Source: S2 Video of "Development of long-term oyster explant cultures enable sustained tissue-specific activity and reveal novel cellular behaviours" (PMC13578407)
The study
The authors cut tissues (heart, visceral mass, mantle, gill) from adult European flat oysters, Ostrea edulis, keep them in one basal medium (L-15 mixed with artificial seawater, 20 °C, dark), and examine the tissue pieces and the cells found in the medium.

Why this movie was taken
It is part of the live description of multicellular bodies, which the authors call microtissues, found in heart cultures apart from the heart piece itself. Four panels, A to D, each show one rounded body with loose cells around it. It is live transmitted-light imaging with no stain or fluorescent marker, so yellow and brown are not marker signals. No experimental treatment is stated. Each panel has a black scale bar, but its length is not given and differs on screen. No clock is printed; frame interval, culture age and whether playback is real time are not known. How the panels differ is not stated.

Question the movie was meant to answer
What, if anything, do these bodies and the cells around them do while being filmed, and does this differ between panels?

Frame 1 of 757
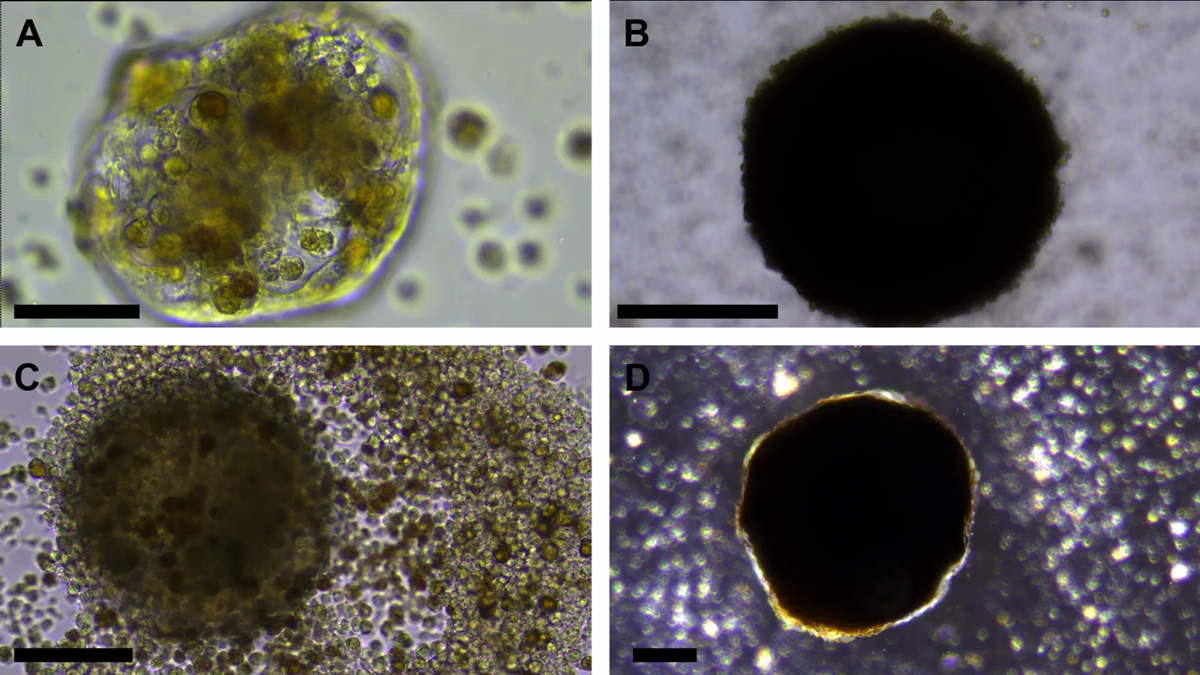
Cells released from an adult oyster heart have gathered, or stayed together, as four rounded multicellular bodies, each surrounded by loose cells. In the intact bivalve heart, muscle cells contract rhythmically to pump hemolymph, hemocytes move through the spaces between them, and pigmented brown cells in the auricle wall take part in excretion. The bodies could inherit any of these cell types, and without markers their identity stays open. The loose round cells are probably largely hemocytes, the brown ones perhaps pigment-laden cells.

The bodies differ in organisation. In A, a smooth, thin boundary layer encloses clear spaces, granular round cells and brown spheres, suggesting a sealed surface around a loose interior. B is too dense to transmit light, and rounded cells stud its edge. C has no sharp boundary: its cells grade into a crowded layer of neighbours, so it could be gaining or shedding cells. D is opaque inside a continuous refractile rim, with few cells close to it.

The film asks whether these bodies are active. Muscle would show as repeated shortening of the body; cilia would show as rotation or steady streaming of nearby cells; hemocytes might crawl. One still frame shows neither movement nor viability.

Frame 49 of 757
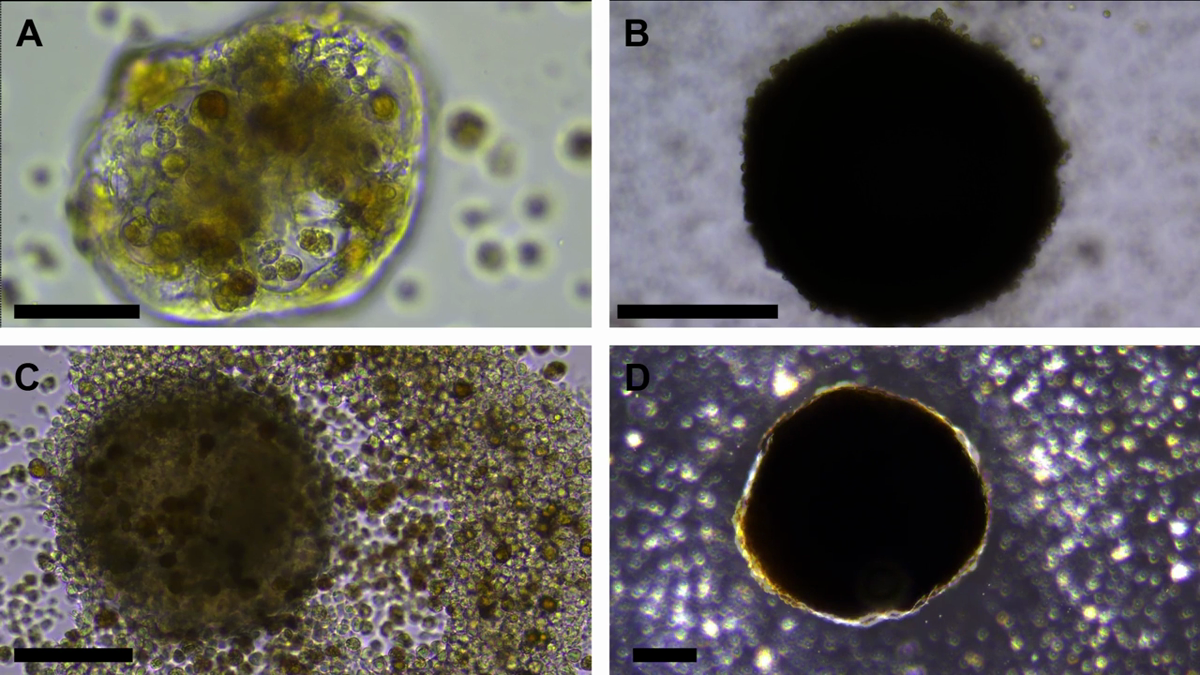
The body in D is turning in place, most probably driven by cilia beating in a coordinated direction on its surface. Refractile and pigmented patches on its rim travel clockwise together, by about an eighth of a turn, and the indentation swings to the underside. The outline keeps its irregular shape, which argues against muscle shortening. Settled cells hold their places, so the stage has not drifted, but fine suspended particles circle the body in the same clockwise sense, far more slowly than the rim. Because the body turns fastest and the water lags, the body probably drags the water rather than the reverse. No cilia are resolved; they could come from epithelium carried over with the heart. In human airway cultures, spheroids covered in beating cilia also spin on their own axis (PMC5364668).

A's lower wall draws in very slightly while its left flank moves out, too little to interpret yet. B and C show no clear rotation, contraction or cell exchange, which says nothing about their viability.

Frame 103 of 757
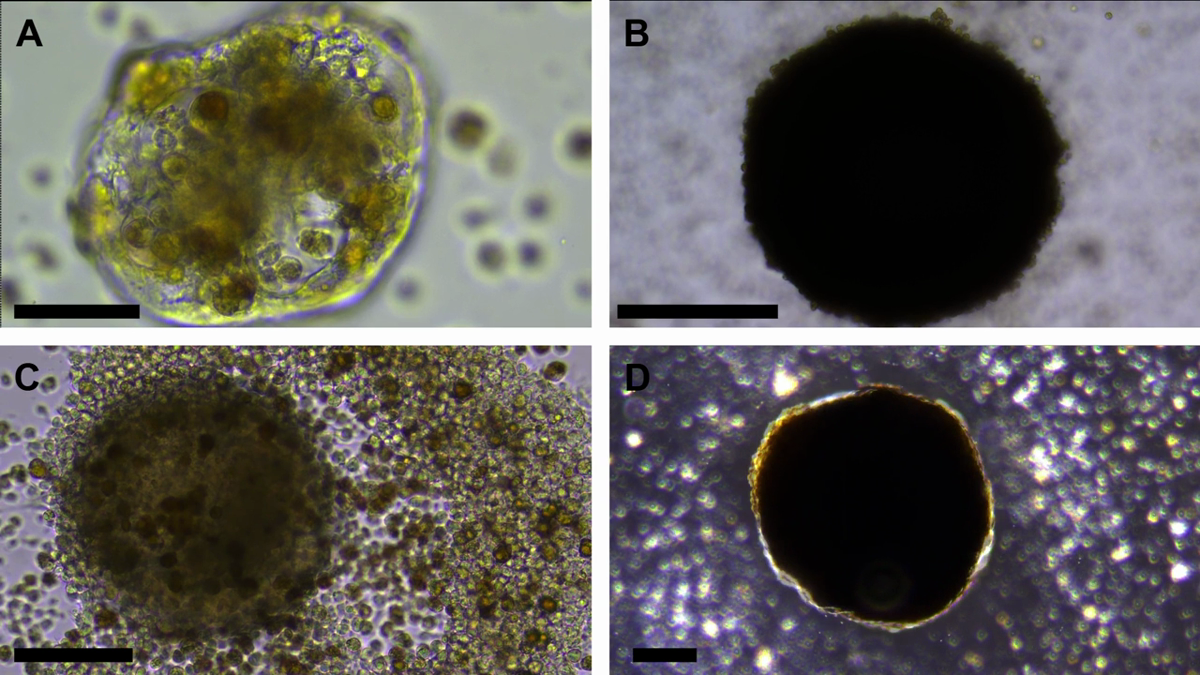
The body in D keeps turning clockwise, through roughly another seventh of a turn, so something is driving it continuously in one direction. Its pigmented segment and a bright patch on the opposite side travel through the same angle, and the angular and flatter stretches of the outline go with them, so the body turns as one piece without shortening. Suspended particles can be followed from image to image along arcs around it, again clockwise, which shows that it stirs the water while the settled cells stay put. Cilia that sweep water backward along the rim would be expected to push these particles the other way. The thrust therefore probably comes from a hidden face, perhaps the underside, while the visible rim drags water round.

The body in A is changing shape slightly: its lower wall swings outward by about 1.5% of the body's height while the left flank moves in, and the loose cells outside keep their places. Slow contraction or a small roll of the body could do this; repetition would help decide. B and C show no clear activity.

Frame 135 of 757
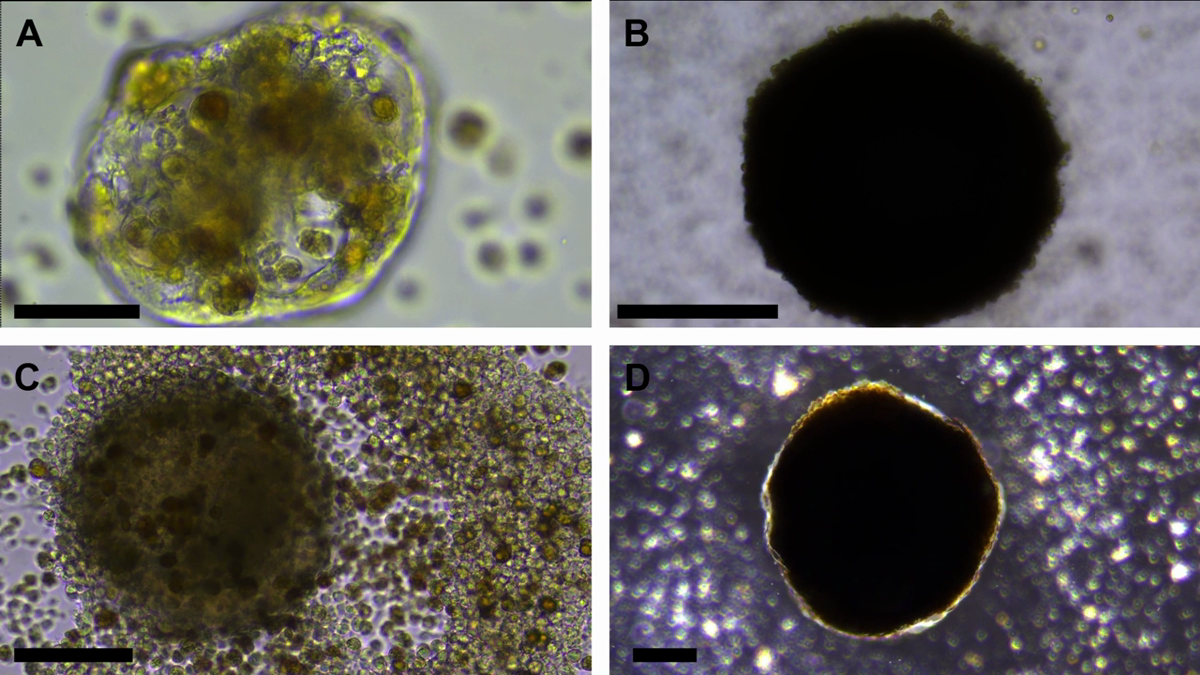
The body in B twitches once during this interval, the first sign of muscle-like activity. It jerks sideways as a whole by nearly 1% of its diameter and is back by the end, while the blurred cells settled behind it do not move, so the stage was not bumped. Small cells suspended next to it swing out and back with it. Its width does not change measurably, so any contracting muscle lies inside, beneath or out of view and pulls the body along. In oyster heart cultures, muscle can keep beating for weeks (PMC7271890), which makes residual heart muscle a likely cause, though one twitch is not a rhythm.

The body in D is still spinning clockwise, by about 45 degrees, with its notch unchanged in shape. It also sits slightly to one side of its earlier position, as an irregular body resting loosely would.

A's lower wall reaches its outermost position and starts back, so its movement is reversing. C remains still.

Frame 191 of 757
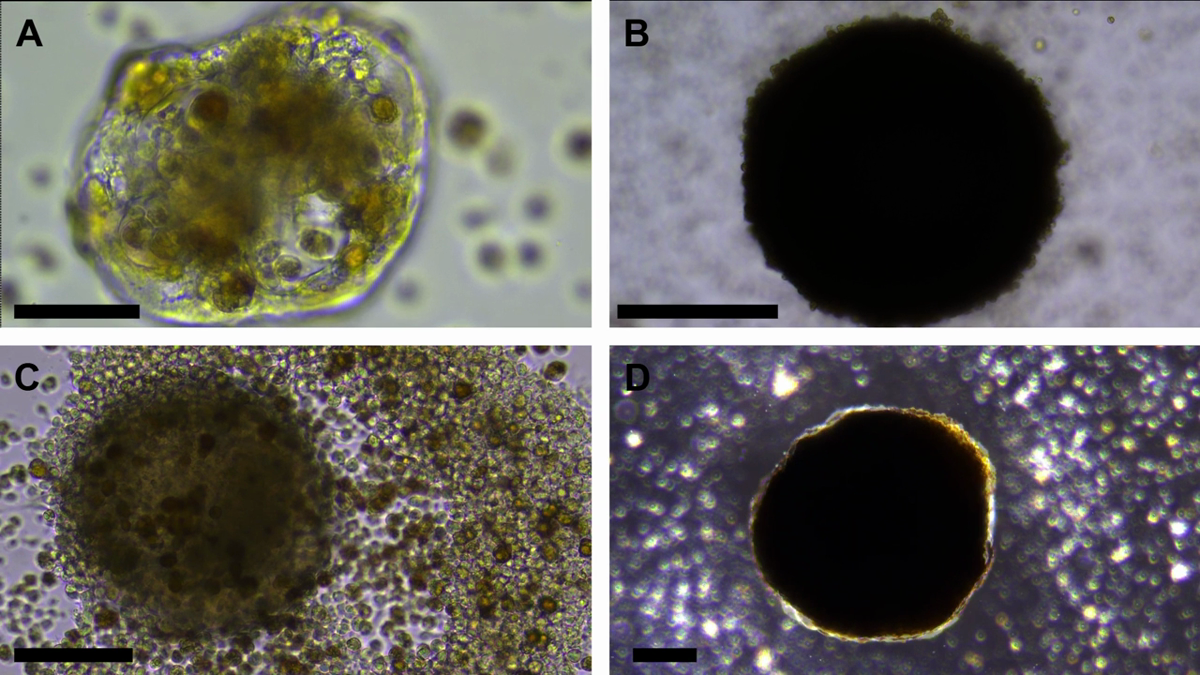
The body in D has now turned clockwise through a little more than half a revolution in total, about 60 degrees of it in this interval. A current pushing on a lopsided body would tend to swing it to a stable orientation and leave it there, whereas this one keeps going, and the particles circling it still lag behind it, so the driving force probably comes from the body itself. Cilia, unresolved and perhaps on its underside, explain this best. The body looks less tall because its long axis has turned, not because muscle has shortened it.

The body in A keeps changing shape. Its lower wall draws in and begins to move out again, the left flank bulges outward, and the upper wall pulls inward by about 1%. Loose cells outside hold their places, and different walls move at different times, which a focus change alone would not produce. Slow contraction of part of the wall, or a gentle roll, remains possible.

B lies still after its twitch. C shows no clear activity.

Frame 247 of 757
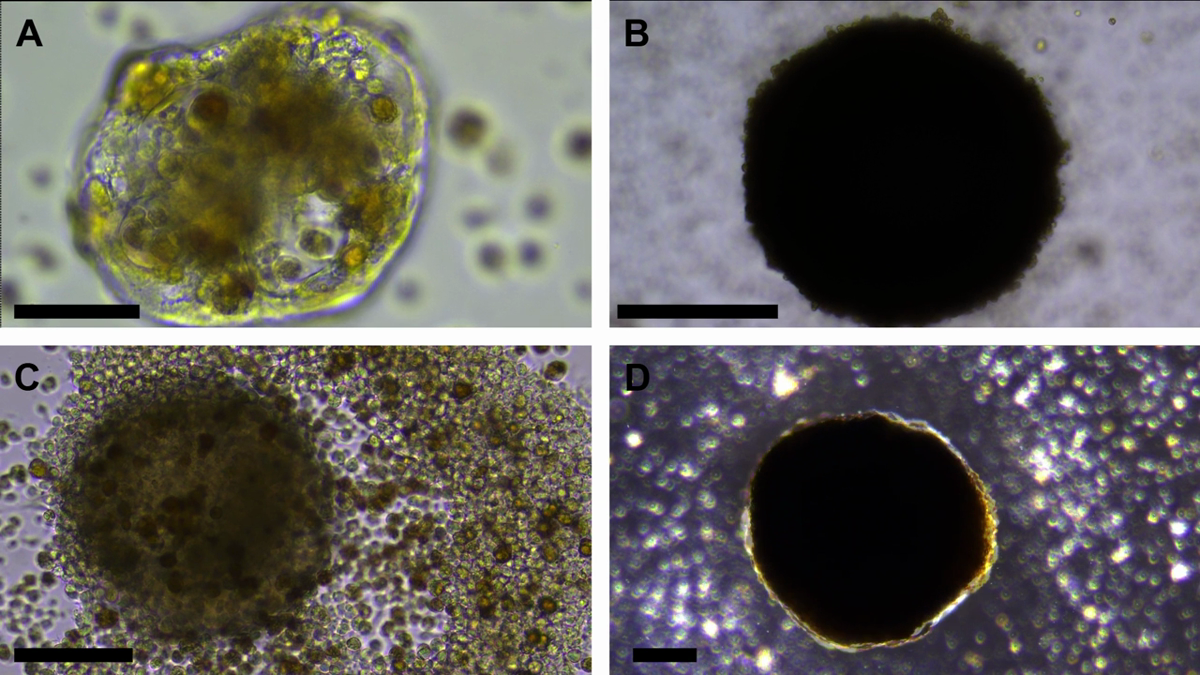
The body in D keeps turning clockwise by another 45 to 50 degrees, bringing the total to about 0.7 of a revolution, so its driving force remains steady and one-directional. The turn comes in similar increments, without the burst and recoil of a muscle twitch such as B made. Many cilia beating out of step would average into this smooth torque, though none are resolved. The angular corners travel with the rim, and nearby settled cells stay in place.

In A, the upper wall reaches its most inward position and starts to relax, while the lower wall swings outward for a second time. An inward pull that lets go again fits a slow, local contraction, although a slight roll of the body could look similar.

The body in C is not entirely quiet around its edge: a crowded patch of cells above it has crept outward together by roughly a sixth of a cell width since the start, while scattered cells farther off have not. B stays at rest.

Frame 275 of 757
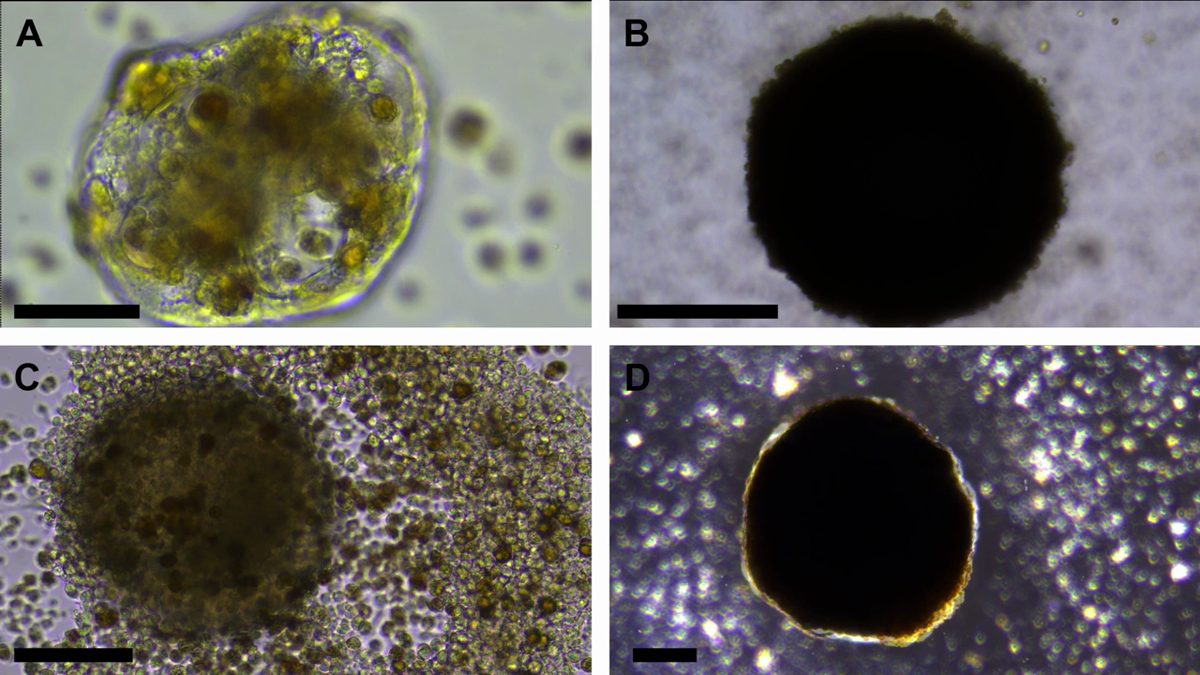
The body in B twitches a second time, in the same direction and about 140 movie frames after the first, so it now looks like a slow beat. The whole visible outline shifts by about 1% of its diameter and is still displaced at the end, while the settled cells behind it do not move. The pull repeats from the same side, as expected if a fixed bundle of heart muscle, hidden in, beneath or beside the body, contracts and tugs it.

The body in D keeps turning clockwise by about 45 degrees, to a little over four fifths of a revolution. It looks narrower and taller because its long axis is turning upright, as expected of a stiff, lopsided object. Particles around it still circle the same way, so the water is being carried round.

A's lower wall lies near its outermost position for the second time, and the narrowed look of the clear pocket fits this slow change of shape. C shows no further clear activity.

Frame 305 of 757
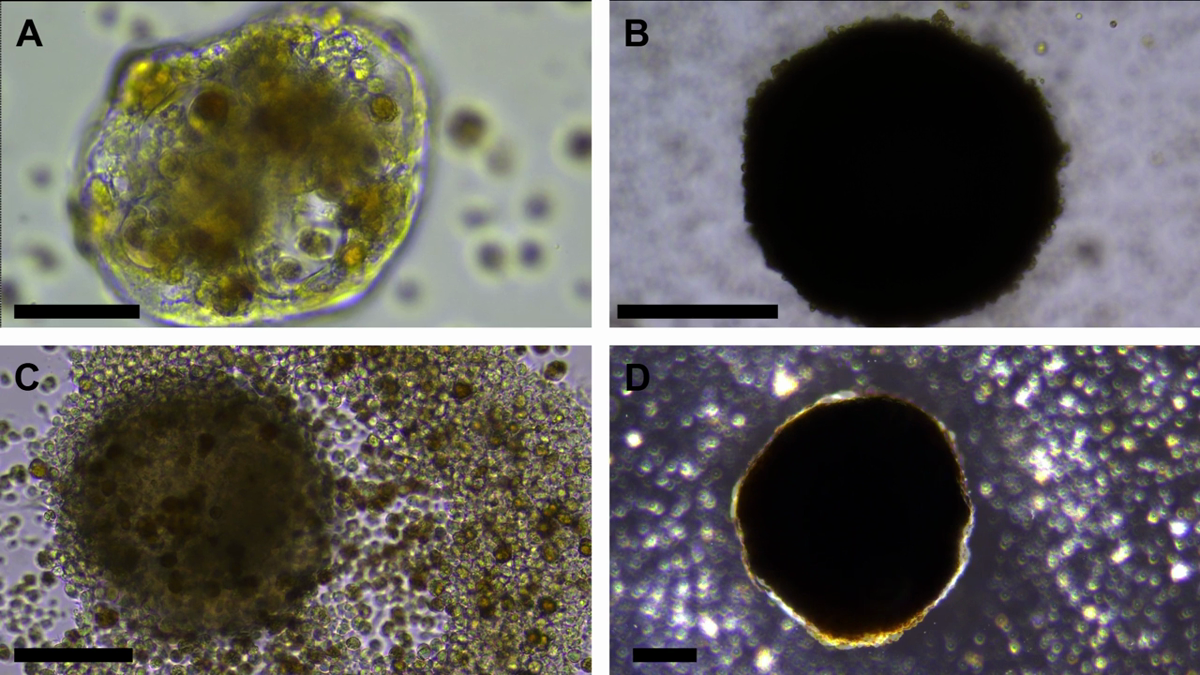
The body in B lets go: within this interval it slides back to its resting place after its second twitch, in two steps rather than the quicker start. A fast pull followed by a slower return is what a muscle contraction and relaxation would give, and the body's unchanged width suggests that it is being tugged rather than squeezed.

The body in D keeps turning clockwise by about 35 degrees, bringing the total to roughly 0.93 of a revolution, so its drive still neither reverses nor fades. The notch reaches the right flank and is probably the indentation that began at the lower right. If so, the outline has survived nearly a full turn, as expected of a firm tissue mass moved by cilia, still unresolved, and not of one reshaped by contraction.

A's lower wall stays near its outermost position while the left flank is drawn in, so opposite sides of the body move in opposite senses. C shows no clear activity.

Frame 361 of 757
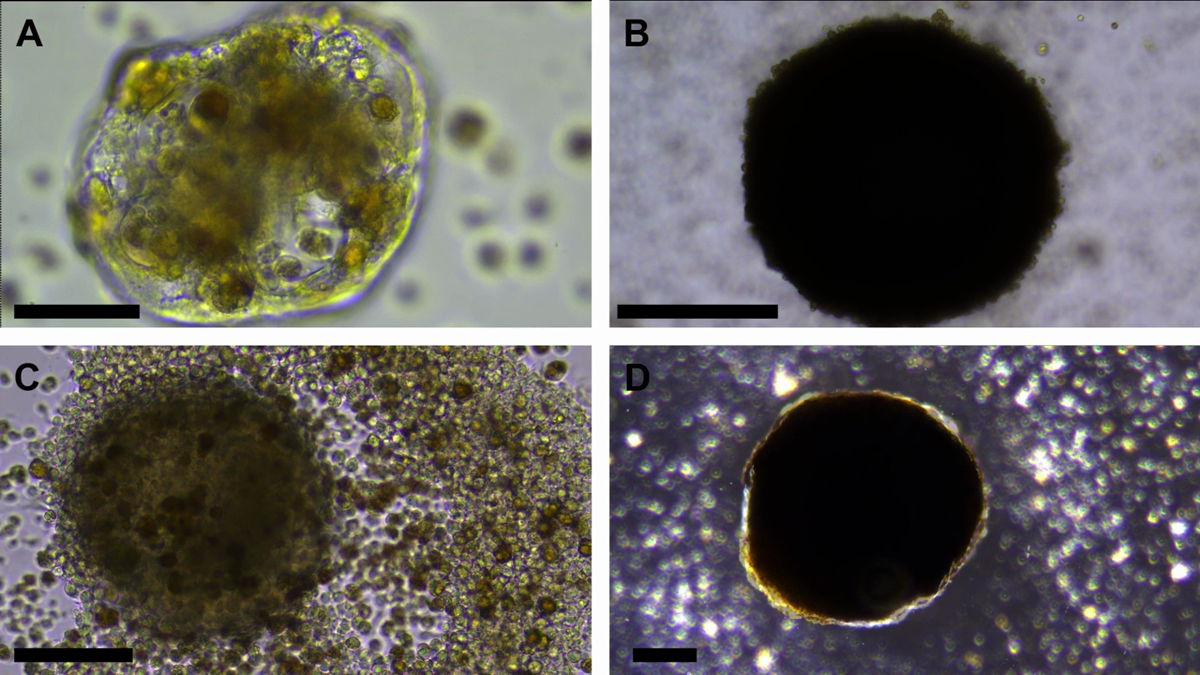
The body in D has completed its first revolution, near frame 325, and turns on, about 50 degrees in this interval. Its notch is back where the first indentation lay, so the body kept its shape through a whole turn. Its centre has meanwhile travelled round a small closed circle, so what looked like slips and wobbles is rotation about a fixed point lying off centre by about 5% of the body's diameter. A contact or attachment on the dish could act as this pivot. Rotation through every orientation makes settling toward balance or untwisting of a tether unlikely. It fits cilia, unresolved, that push against the dish or the water beneath, because particles beside the rim are carried along with it.

A's lower wall draws in and its left flank moves out, completing a second cycle about as long as the first. Such repetition favours slow rhythmic contraction over focus drift, although gentle rocking remains possible.

B lies at rest between twitches. C shows no clear activity.

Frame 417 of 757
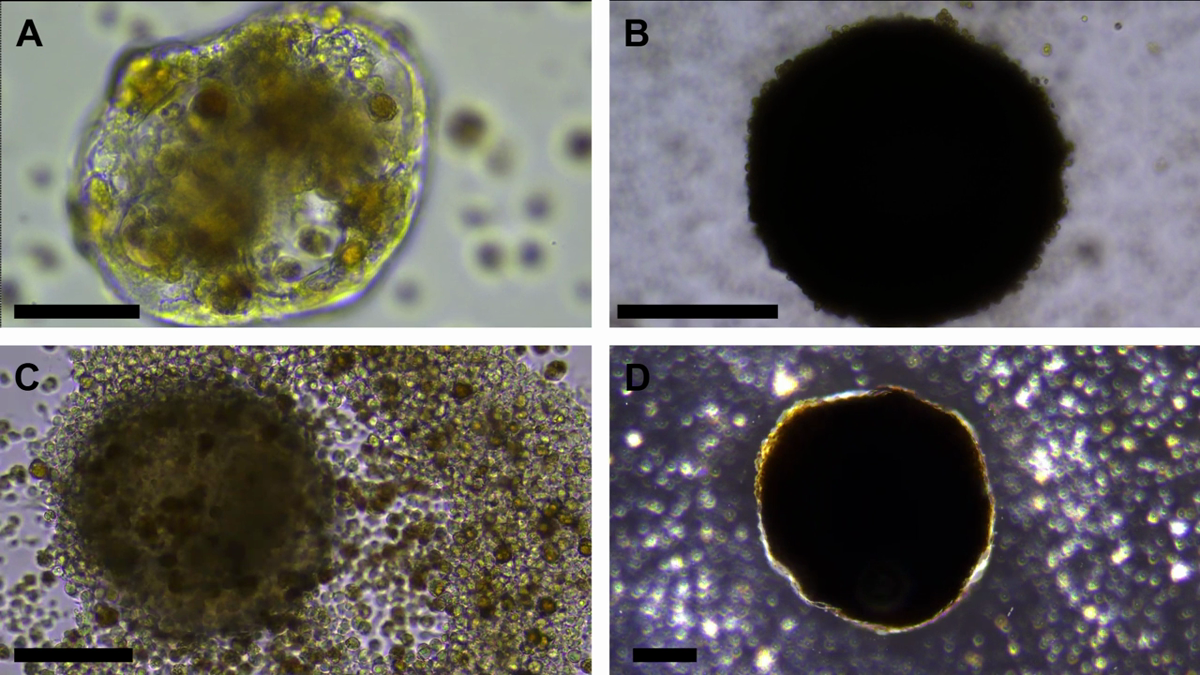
The body in B twitches a third time, about 155 movie frames after the second, again by about 1% of its diameter and in the same direction. Three similar jerks at similar intervals make a rhythm, so heart muscle that still paces itself is the likely cause. The suspended cells nearest the body swing with it, those farther away swing less, and the blurred settled cells not at all, which points to the body as the source rather than a passing current.

The body in D is in its second revolution, turning clockwise by about 75 degrees. The interval holds five steps of some 15 degrees, the usual size, so the larger angle does not mean faster beating of the unresolved cilia. The same rim features retrace their first-lap course, so it spins about a nearly constant upright axis rather than tumbling.

A's lower wall bulges outward for a third time while its scattered outer cells stay put. C's upper patch of loose cells continues to creep slowly away.

